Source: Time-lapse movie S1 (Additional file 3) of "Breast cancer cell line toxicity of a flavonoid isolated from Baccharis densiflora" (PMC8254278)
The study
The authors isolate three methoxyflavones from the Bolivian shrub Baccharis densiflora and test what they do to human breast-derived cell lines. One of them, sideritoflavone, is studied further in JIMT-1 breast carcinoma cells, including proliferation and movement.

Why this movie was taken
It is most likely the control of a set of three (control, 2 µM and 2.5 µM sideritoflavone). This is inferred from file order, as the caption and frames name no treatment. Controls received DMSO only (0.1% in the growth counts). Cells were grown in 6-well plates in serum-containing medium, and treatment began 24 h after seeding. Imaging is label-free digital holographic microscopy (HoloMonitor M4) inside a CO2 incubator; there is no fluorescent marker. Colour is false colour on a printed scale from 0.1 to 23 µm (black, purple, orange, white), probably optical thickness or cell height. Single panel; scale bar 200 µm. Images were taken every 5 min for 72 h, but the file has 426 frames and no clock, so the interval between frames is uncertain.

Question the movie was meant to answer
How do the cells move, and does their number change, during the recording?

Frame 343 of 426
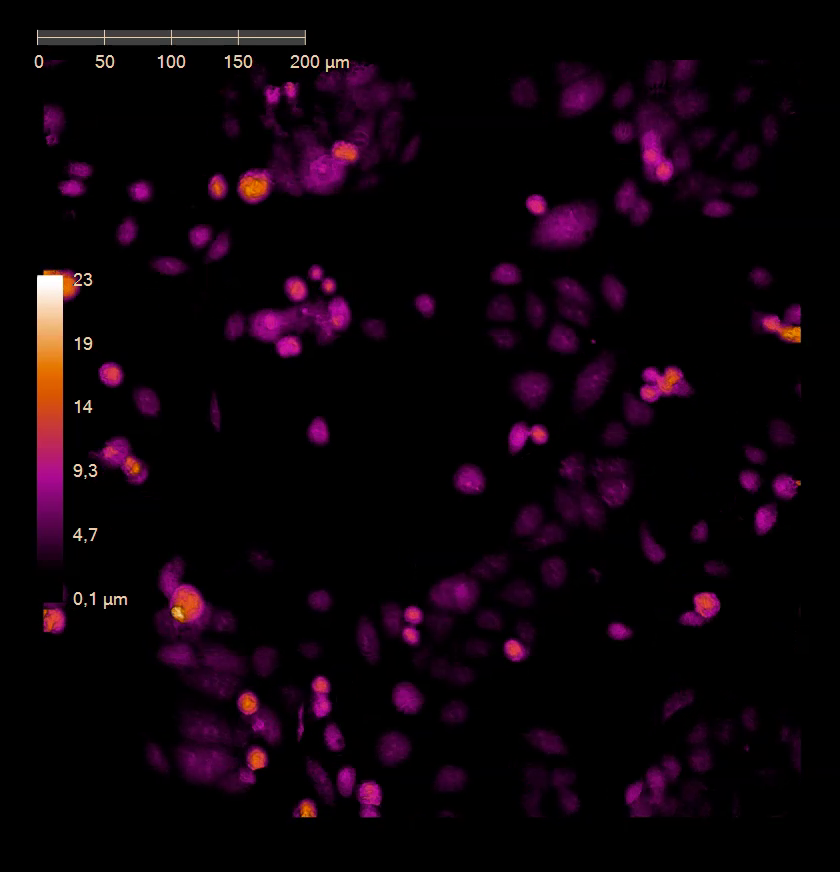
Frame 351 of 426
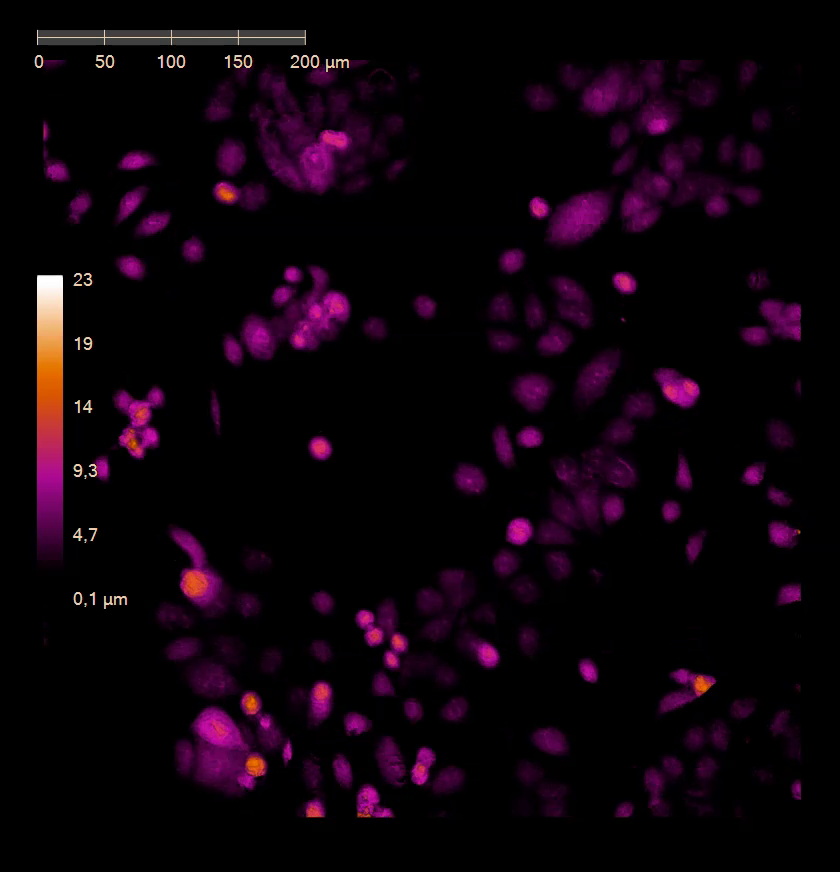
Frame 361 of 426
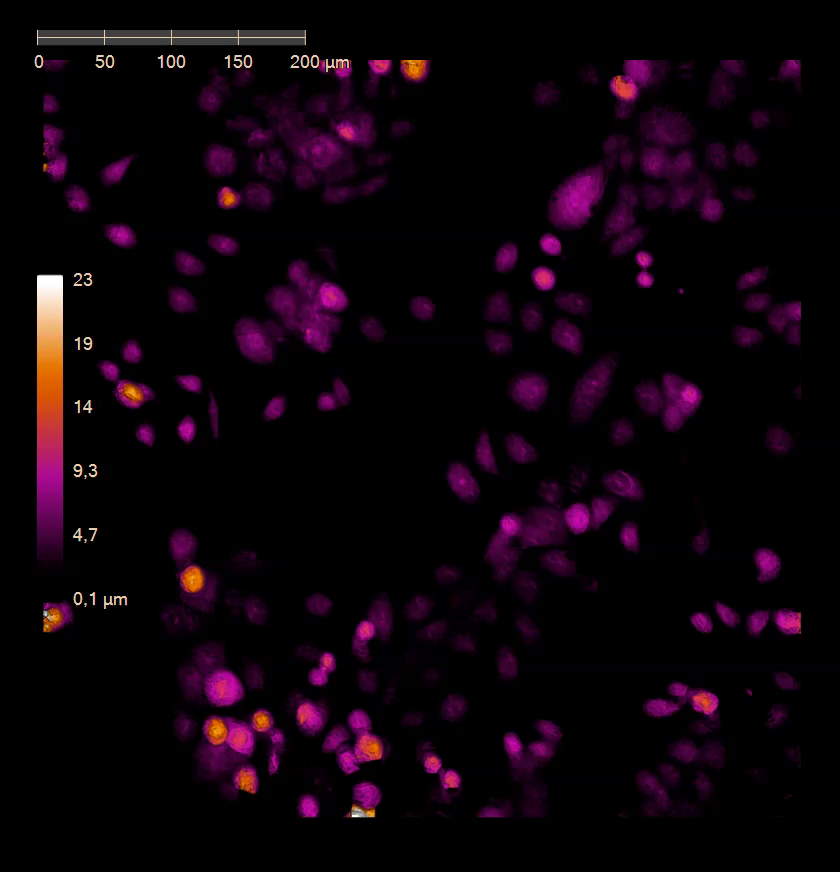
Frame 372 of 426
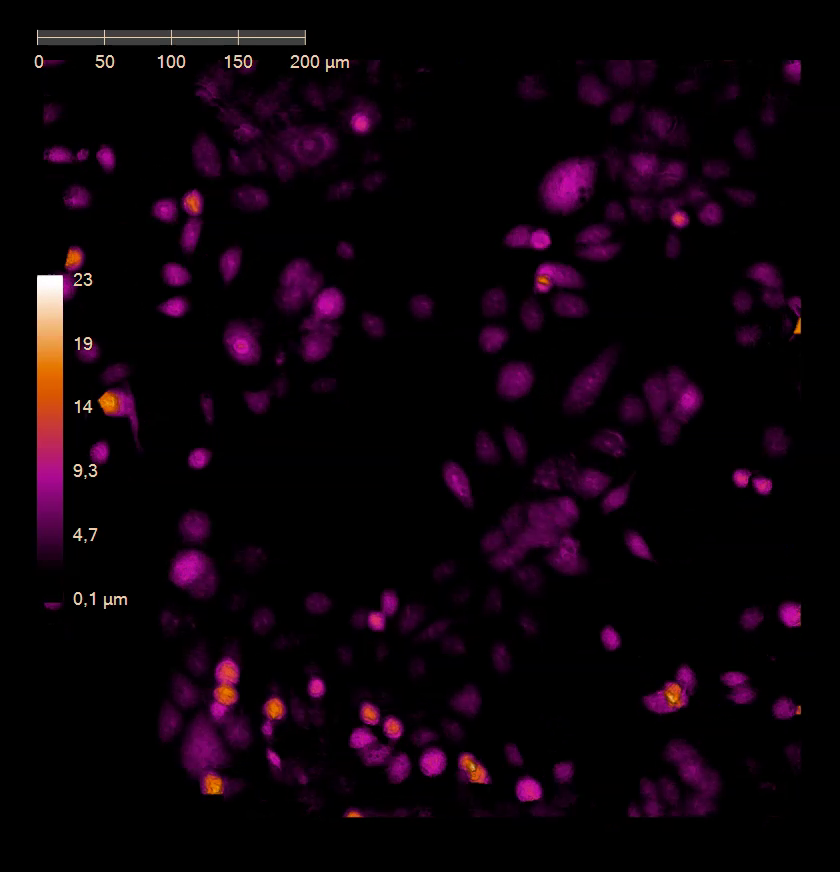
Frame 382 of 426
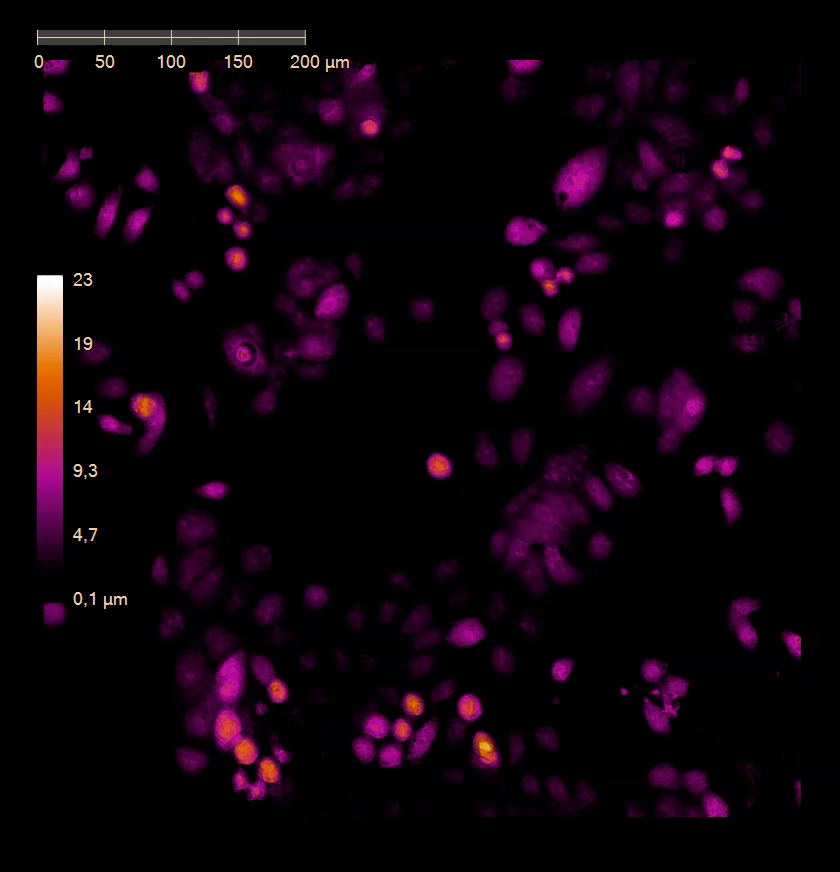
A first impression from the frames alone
A dense body lies on or in a rounding cell, which stays round about 25 frames and then flattens without visible division. Seen: at 341 a very dense core sits within a thicker rim, and at 343 the dense spot is at the cell's edge. By 351 there is one thick round body with a curved, elongated cell pressed against it. It is still round at 365, but a broad, thinner single body lies there at 372. The notes treat the moving spot and the non-dividing cell separately; they may be linked. Known: engulfed or invading cells can obstruct host cytokinesis and leave a larger, binucleate host. Inference: a cell-in-cell event, or a fragment taken up or overlying, could have caused the failed or skipped division.

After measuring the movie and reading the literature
Newborn cell rides a neighbour through likely division
In one event, a dense spot on a rounding breast cancer cell was probably one newborn daughter of the cell next door, and the rounding cell probably divided rather than failing to, although whether the small cell was on top of it or inside it cannot be told.

The tests that would decide enclosure, two-colour membranes and z-stacks, cannot be run on this movie, and the volume test fails because a neighbour's summed thickness triples merely on rounding. What follows is one event.

The first reader saw a very dense core in a rounding cell, a long round stage, and flattening without division. The core is real. At frames 338-343 it rises to about 21 um over a surrounding ring of 6-11 um, below the top of the scale. Its sharp dark border may be an unwrapping fault, so the value is unsafe. It also has an earlier history. The neighbour below thickens at 315-318 and splits at 319. One daughter flattens; the other stays small and round, moves onto the host and can be followed through 337 while it thins and shrinks. It drifts from right to left, and the core appears at 338. That last step is large, so the link is inferred. On this reading the dense body is a newborn cell; whether on or inside the host is unknown.

The failed division is not supported. The host is thick for six frames. At 344 a thinner body, B, appears beside a lobed dense body, A, and an automatic finder also flags a split there. A stays round to about 370 and flattens, with B next to it. Between 380 and 381 A parts into a small spindle, C, and a larger cell, D. All three persist to about 420. A local count by eye goes from six to seven cells. The simplest account is division at 344, one product staying round with the passenger, and the passenger leaving at 381.

One result counts against it. Among 130 candidate splits, the longer-lasting product stays thick for a median of 8 frames, and only 11 reach 26; A stayed 27. That long round stage was rightly noticed and keeps open a late division at 380, delayed by the body. A three-way division is also possible.

Dense-core frames are common in all three movies, and those inspected mostly reflect overlap or ordinary round cells, so the look alone is no evidence of a cell within a cell.

The paper uses these recordings for cell number and distance and does not discuss the event. Daughters entering neighbours, enclosed cells in dividing hosts, and live exit are each published. What is left is one ambiguous example joining known steps.

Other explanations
1. No division at 344: B is S or a cell exposed from beneath, and the host divided late at 380-381 after about 40 frames, delayed by the body (about 20%). Closest to the first reader. For: A's roundness is unusually long (27 frames; 11 of 130 candidates reach 26). Against: A had flattened before it parted, and the split finder flags 344.
2. Three-way division of the host, B leaving first and C and D parting late (about 15%). For: three lobes at 344; another big cell in this movie has a three-lobed stage at 278. Against: needs S to have died or merged; one lobe lies where the spot was at 343.
3. Host never divided (about 5%). Against: B, C and D occupy its place after 381.
4. Apoptotic fragment or debris (about 5%). Against: visible origin as a round daughter at 319, and no fragment drifts off. For: small knobs on A at 357-368 remain unexplained.
5. Focus, unwrapping or saturation artefact (about 5%). Against: the spot is followed through 320-343. The sharp dark edge around the core at 340-342 may be a phase-unwrapping fault, so 21 um should not be taken literally.

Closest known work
Nearest: PMC5505699 (opened in passages), Durgan 2017. In adherent MCF7 and HCT116, and Cdc42-depleted 16HBE, cells in or just after mitosis enter adherent neighbours, with one movie of a single daughter engulfed; entotic hosts are more often multinucleate. Same: a just-born daughter goes to a neighbour. Differs: enclosure shown by confocal and EM, not here; other cell lines; in the passages I read, no host dividing with a live passenger.
PMC9816111 (opened in passages): cell-in-cell bodies in dividing mouse cortical progenitors, longer mitosis, abnormal cytokinesis; bodies can be engulfed, retained and released. Same: body with a dividing host. Differs: Pals1-mutant tissue, labelled membranes.
PMC5624876 (opened in passages): adherent MCF7, 13 followed; inner cell degraded in 9, exited in 4. Same: live exit. Differs: exit not linked to host division in the passages read.
PMC7563411 (opened in passages), review: inner cells can remain viable, enter mitosis and leave.
PMC10907354, PMC11059358, PMC12524069: search openings only.
Left as new: at most one unlabelled JIMT-1 event joining these known steps. The JIMT-1 holography search returned no such report.

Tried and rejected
Summed volume before and after: rejected, it triples on mere rounding. Dense-core-in-rim as an automatic marker: rejected as non-specific, it also picks up lone round cells, overlaps, edge objects and divisions. Round-body lifetime as proof of arrest: rejected, 58 thick-peak tracks in this movie last >=20 frames, some of them edge or lasting round objects. Automatic split finder: kept only as weak support, since it mixes real divisions with touching cells and misses the split at 319. First screen of other movies gave no output and was replaced by a check. Raw phase and amplitude images, membrane labels and z-stacks are not available.

